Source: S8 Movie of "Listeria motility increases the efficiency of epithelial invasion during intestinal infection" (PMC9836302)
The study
The authors combine imaging of bacteria on slides and on explanted mouse and human intestine with computer simulations, to ask whether and how bacterial motility affects Lm encounters with the gut epithelium.

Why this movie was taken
Culture temperature changes more than flagellar gene expression in Lm, so the authors compared two strains grown at the same temperature. Strain 10403 (top row, labelled "10403 Lm-RT") and a 10403 flaA deletion mutant (bottom row, labelled "flaAmut Lm-RT"; flaA is a flagellar gene) were cultured overnight at room temperature (RT, about 25°C) and mounted on a glass slide. Bright field video microscopy, no fluorescent marker; bacteria appear as small dark dots or rods on grey. Left panels: full fields, 697 x 522 µm. Right panels: zooms of the boxed upper-left regions of the same fields. Images were acquired every 250 ms; no clock or scale bar is visible in the frames supplied, and total duration is not given in the caption.

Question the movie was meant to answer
How do the bacteria of each strain behave over time on the slide, and do the two strains differ?

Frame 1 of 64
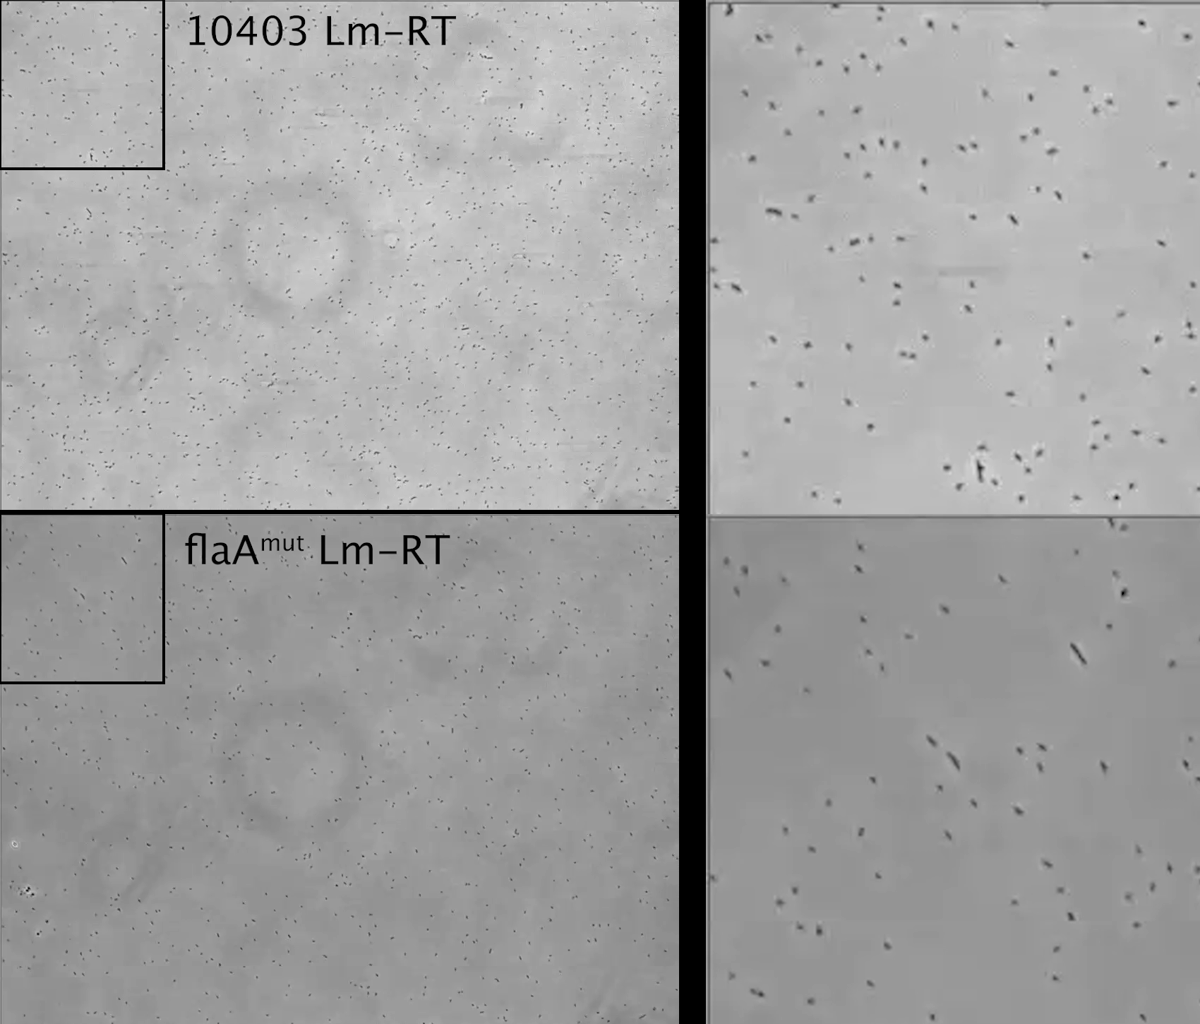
*Listeria monocytogenes* is a short Gram-positive rod that swims by rotating several flagella spread over its surface. Each filament is built from the flagellin FlaA and turned by a membrane motor known to be powered by ion flow. In other work, the repressor MogR shuts down flagellar genes near 37°C in most strains, while at about 25°C the anti-repressor GmaR relieves that block [PMC3150276]. Room-temperature culture should therefore let 10403 build filaments, whereas the flaA mutant shares the rest of the cold-grown physiology but lacks flagellin. The comparison thus isolates the flagellum: without it, cells should move only by Brownian jiggling, sedimentation or fluid drift, the last of which would carry neighbours together.

At this moment both populations are dispersed, mostly as single rods or short pairs, with no large aggregates. The 10403 suspension is denser, about 1.6-fold in the zooms, and a few cells sit close together around one dark elongated object. Some mutant rods are 8–10 µm long, probably dividing cells or short chains that have not separated. Neither difference shows a flagellar effect, since density may simply reflect loading. One frame cannot reveal swimming; displacement across successive 250 ms intervals will have to.

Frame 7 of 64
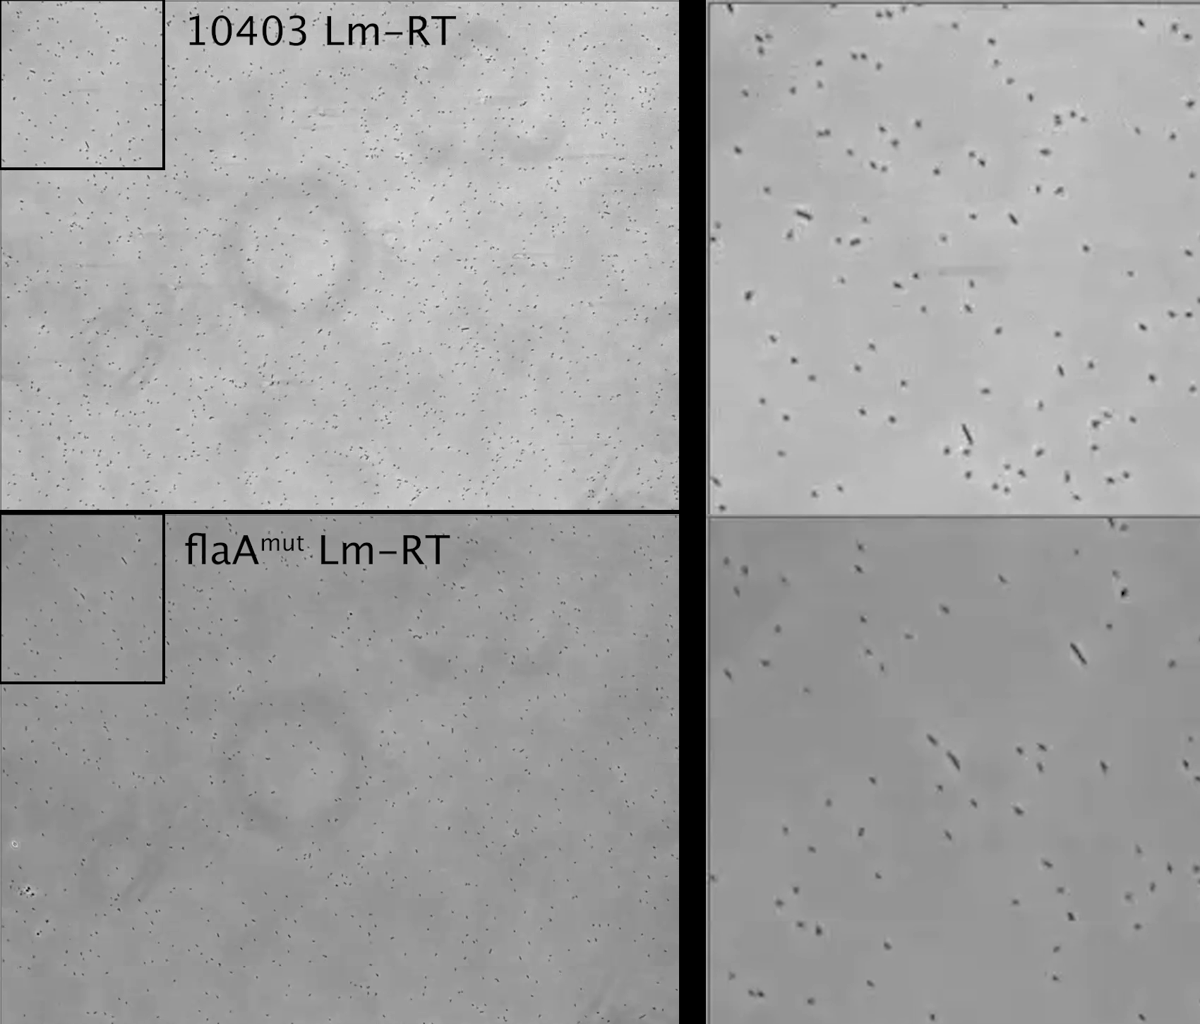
The 10403 rods are swimming. Two elongated 10403 cells, probably dividing or chained, advance steadily along their own long axes, one by about 10 µm sideways and the other by about 13 µm upward. Two of the intervening images are repeats, so the paths span four steps; at 250 ms per step that is about 10 and 13 µm/s. Shorter rods move several micrometres on other headings. Other 10403 rods beside them barely move, so fluid drift cannot explain this. Progress along the cell axis fits rotating filaments bundling behind the body and pushing it, though no filaments are visible here.

The still 10403 cells may be attached to the glass, paused or without working flagella. The flaA mutant rods keep their places, but their row shows the same image through frame 6, so this stillness is not yet evidence: only one new mutant image has appeared, with shifts below 1 µm. The loose group around the dark object I noted earlier is not a fixed aggregate: the object is itself a swimming rod, and its neighbours are rearranging.

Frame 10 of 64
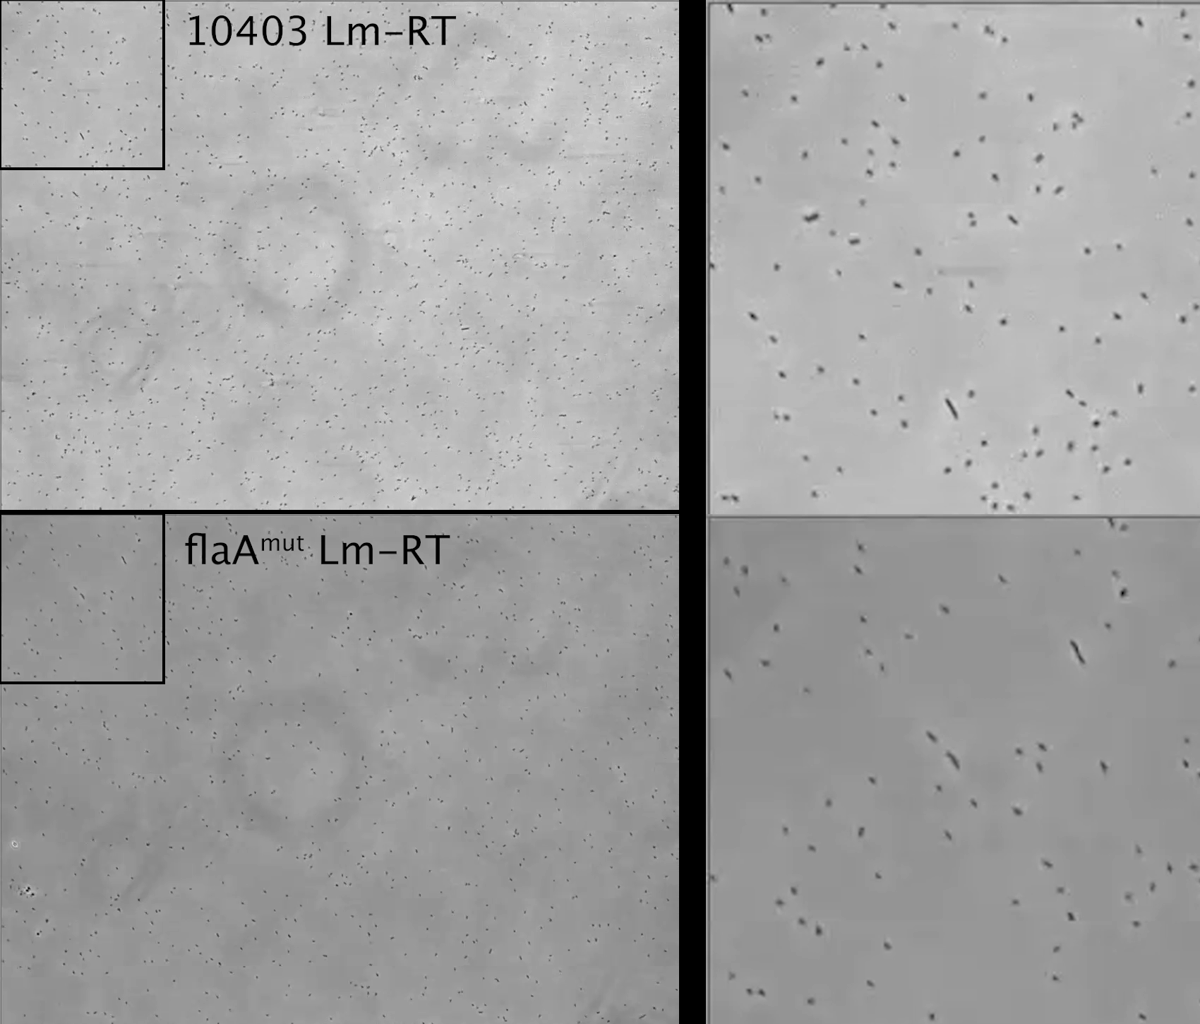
The 10403 cells now show the two phases expected of a flagellated swimmer: directed runs and reorientations. The longest rod runs straight along its own axis, covering about 10 µm in three similar steps, or roughly 13 µm/s if frames are 250 ms apart, the same speed as before. The other elongated cell creeps only 2–3 µm, then stalls as its axis swings to a new tilt. In other peritrichous bacteria, motor reversal disrupts the filament bundle and turns the cell; that may apply here, but collision or brief contact with the glass could also explain it. Several 10403 rods still hold position among the swimmers, so the population remains mixed.

The flaA mutants keep their arrangement. Most do not move measurably, and a few, including one long rod, creep by about 1 µm, mostly in the same direction, as weak drift of unattached cells would produce. Cold growth alone therefore does not produce runs here; flagellin appears necessary.

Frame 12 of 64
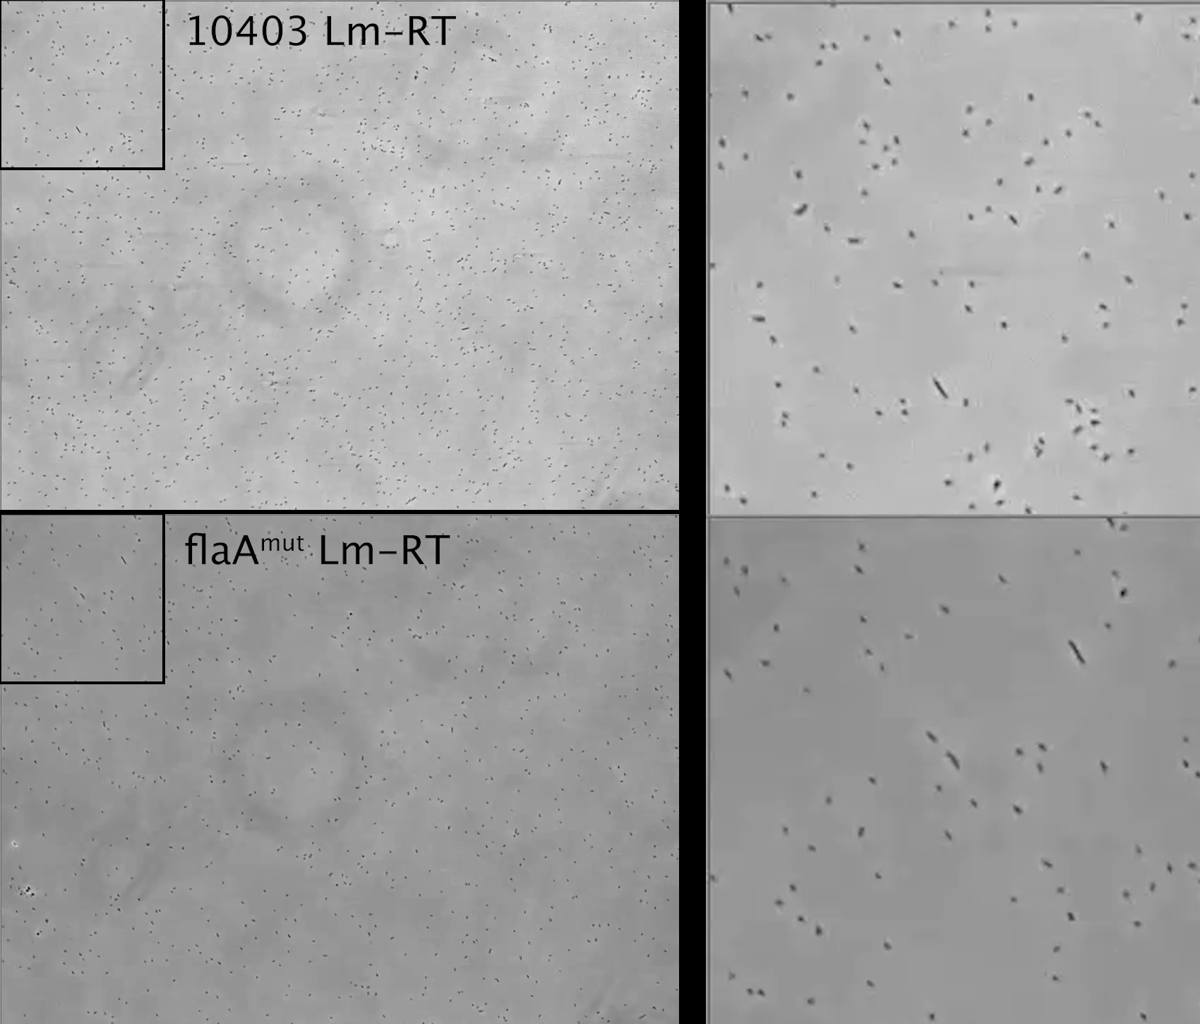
The longest 10403 rod keeps running without turning, so its flagellar bundle is probably staying intact. It follows its own axis for about 8 µm in two similar steps, near 15 µm/s if frames are 250 ms apart, close to its last speed.

The other elongated cell is still reorienting. It barely moves in the first step while its axis swings, then shifts 3–4 µm across that axis rather than along it. Its body now looks bent, perhaps two joined cells whose filaments push in different directions, although a collision or a brief hold on the glass remains possible. A shorter rod also turns while travelling only 2–3 µm. Two other rods hold position amid moving neighbours, so not every 10403 cell swims at once.

The flaA mutants keep their arrangement. The few that move shift about 1 µm in a common direction, which is passive drift rather than propulsion. Their long rod hardly moves, and the small kink seen in it one moment and gone the next is too slight in this compressed image to read as flexing.

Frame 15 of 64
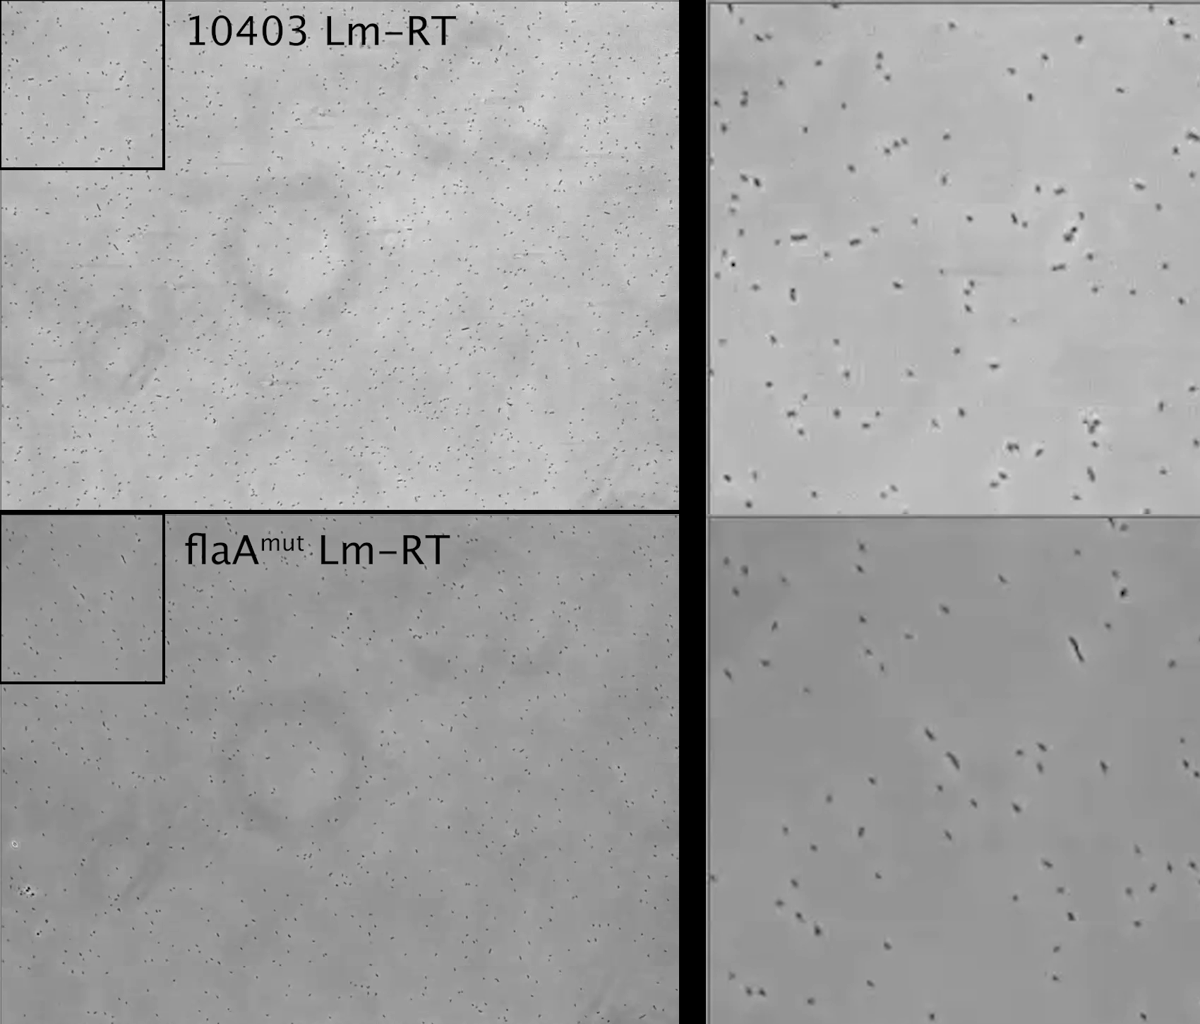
The 10403 swimmers keep running while neighbours that probably adhere to the glass hold their places. The longest rod continues along its axis at about 3 µm per step, near 13 µm/s at 250 ms intervals. The other elongated cell comes out of its reorientation: its axis keeps swinging as it advances 2–4 µm per step, and it ends more closely aligned with its travel, as expected if its filaments have rebundled.

In the last step the longest rod disappears and every swimmer lies in a new place, too far for their earlier speeds. The 10403 clip therefore breaks here and resumes at another moment, so the step says nothing about speed or about where the rod went. Several 10403 rods remain exactly where they were, so the field is the same and these cells hold still across a longer gap.

The flaA row shows no such break. Its rods shift by less than 2 µm; the few that move do so mostly in a common direction, the long rod by about 1 µm along its axis, so slow passive drift continues and no cell runs.

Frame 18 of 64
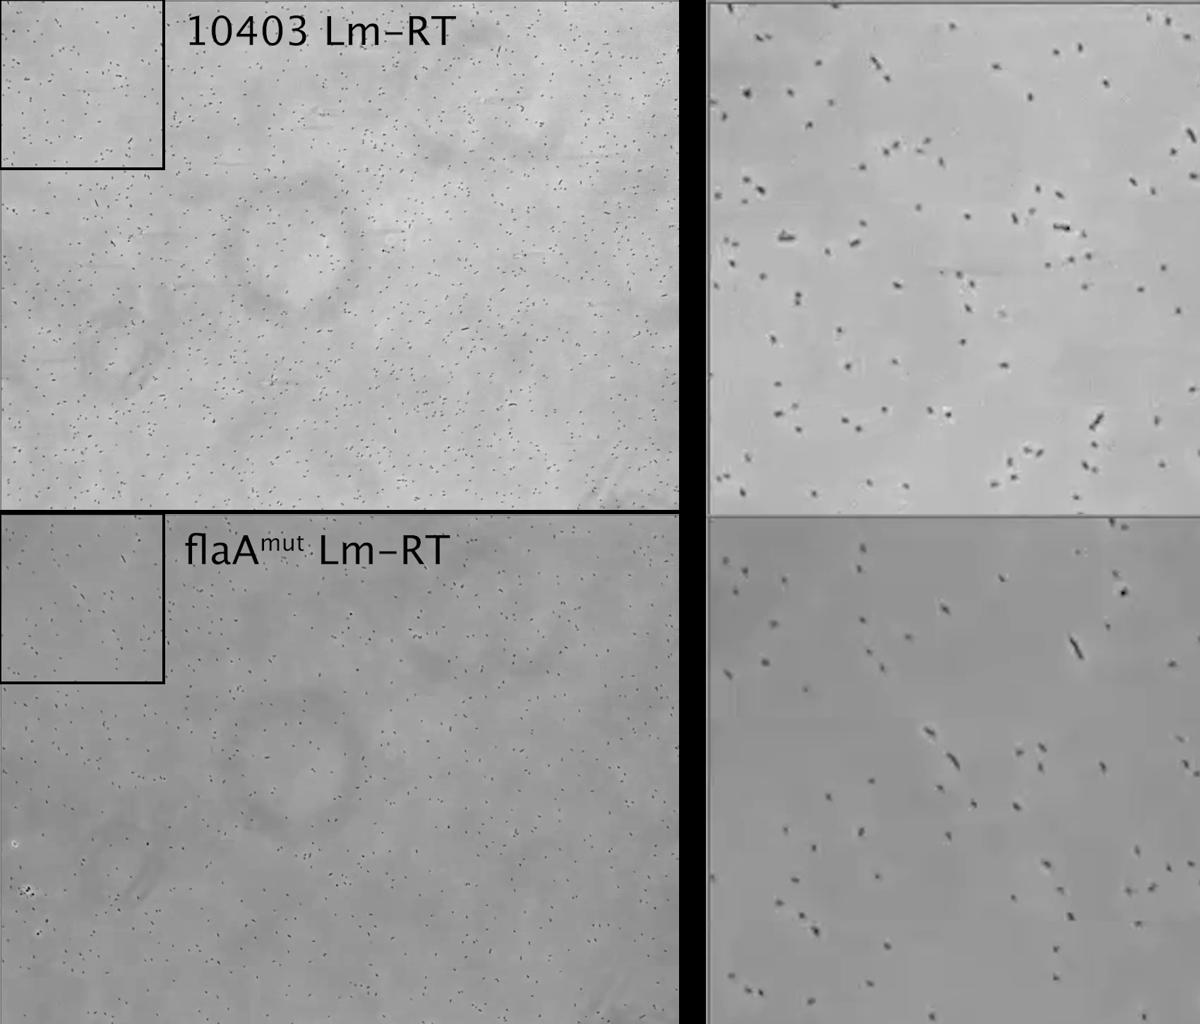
The 10403 population is still a mixture of moving, turning and stationary cells. One elongated rod advances about 4 µm along its nearly level axis over two new steps, near 7–8 µm/s at 250 ms, below the 13–15 µm/s of the longest rod; its flagella may be delivering less thrust, or the glass may be slowing it. A second elongated cell, at the right edge, steepens by about 40° while its centre hardly moves, a slow reorientation without travel. Two other dark bodies also seem to turn or lengthen, but their lobed outlines show that each is a group of short rods overlapping or lining up rather than one cell tipping.

In a row of three short rods, two hold position while the third pulls away by roughly 5 µm, which again rules out drift. The flaA mutants keep their places to within about 1 µm.

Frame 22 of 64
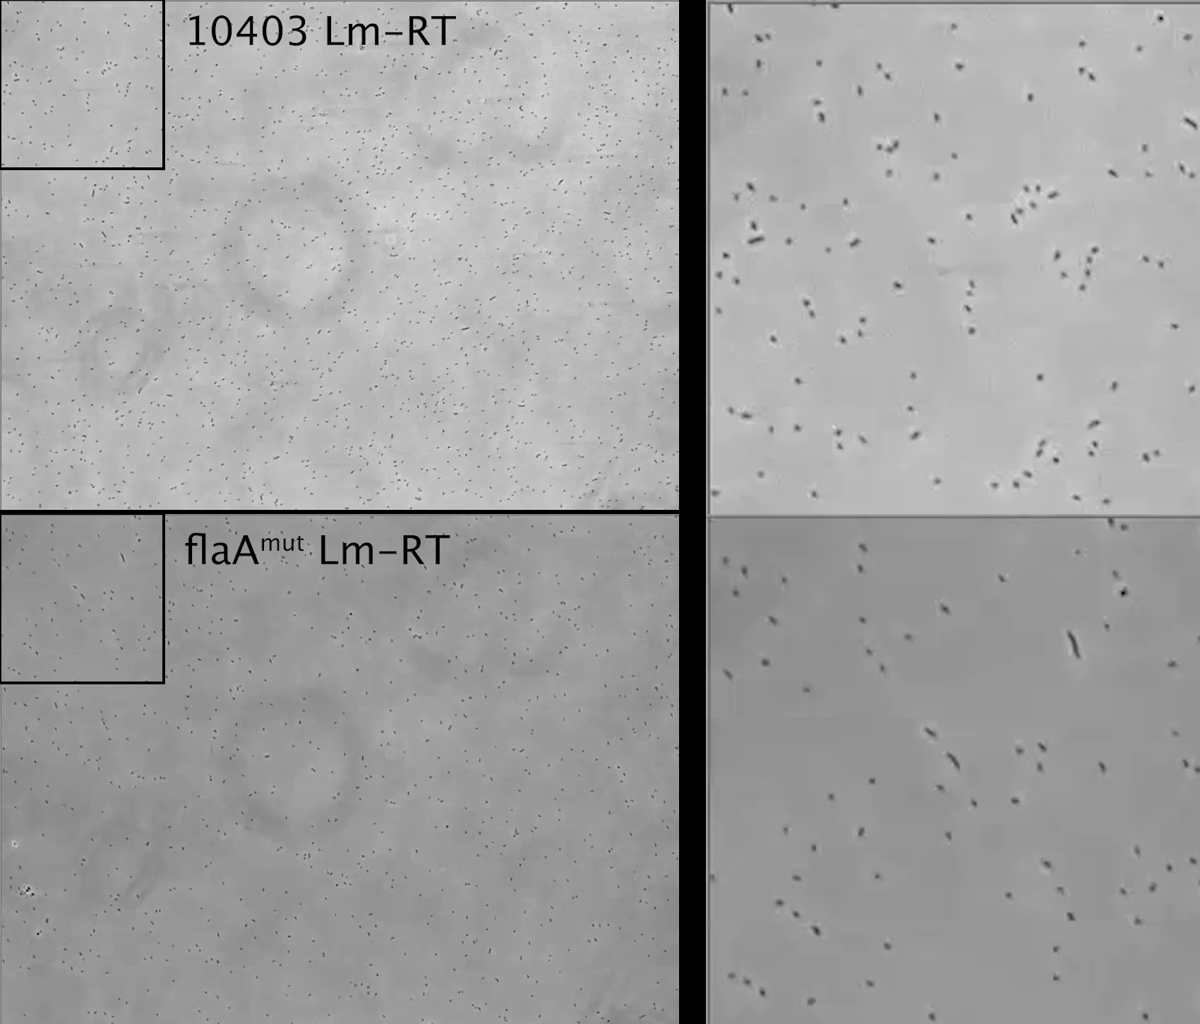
The 10403 swimmers keep alternating runs and turns. The elongated cell on the left continues its run along the same nearly level axis, covering about 11 µm in four steps of 2–3.5 µm, near 11 µm/s at 250 ms, so its flagella now drive it faster than before. The elongated cell at the right edge advances about 3 µm, stalls and then tilts. The two cells run and turn out of step, so each probably controls its own flagella, though the glass may contribute.

Swimmers also meet and part. Two dark, elongated bodies resolve into separate shorter rods, confirming that they were cells aligned or overlapping. Such brief contacts show no lasting adhesion between cells. Several 10403 rods still hold their places.

The flaA mutants keep their arrangement. Most are motionless, while about a dozen shift 1–3 µm, mostly in the same direction. The long rod moves about 1.5 µm with them and its axis turns slowly. That shared heading fits slow drift of unattached cells past attached ones, not Brownian motion alone.

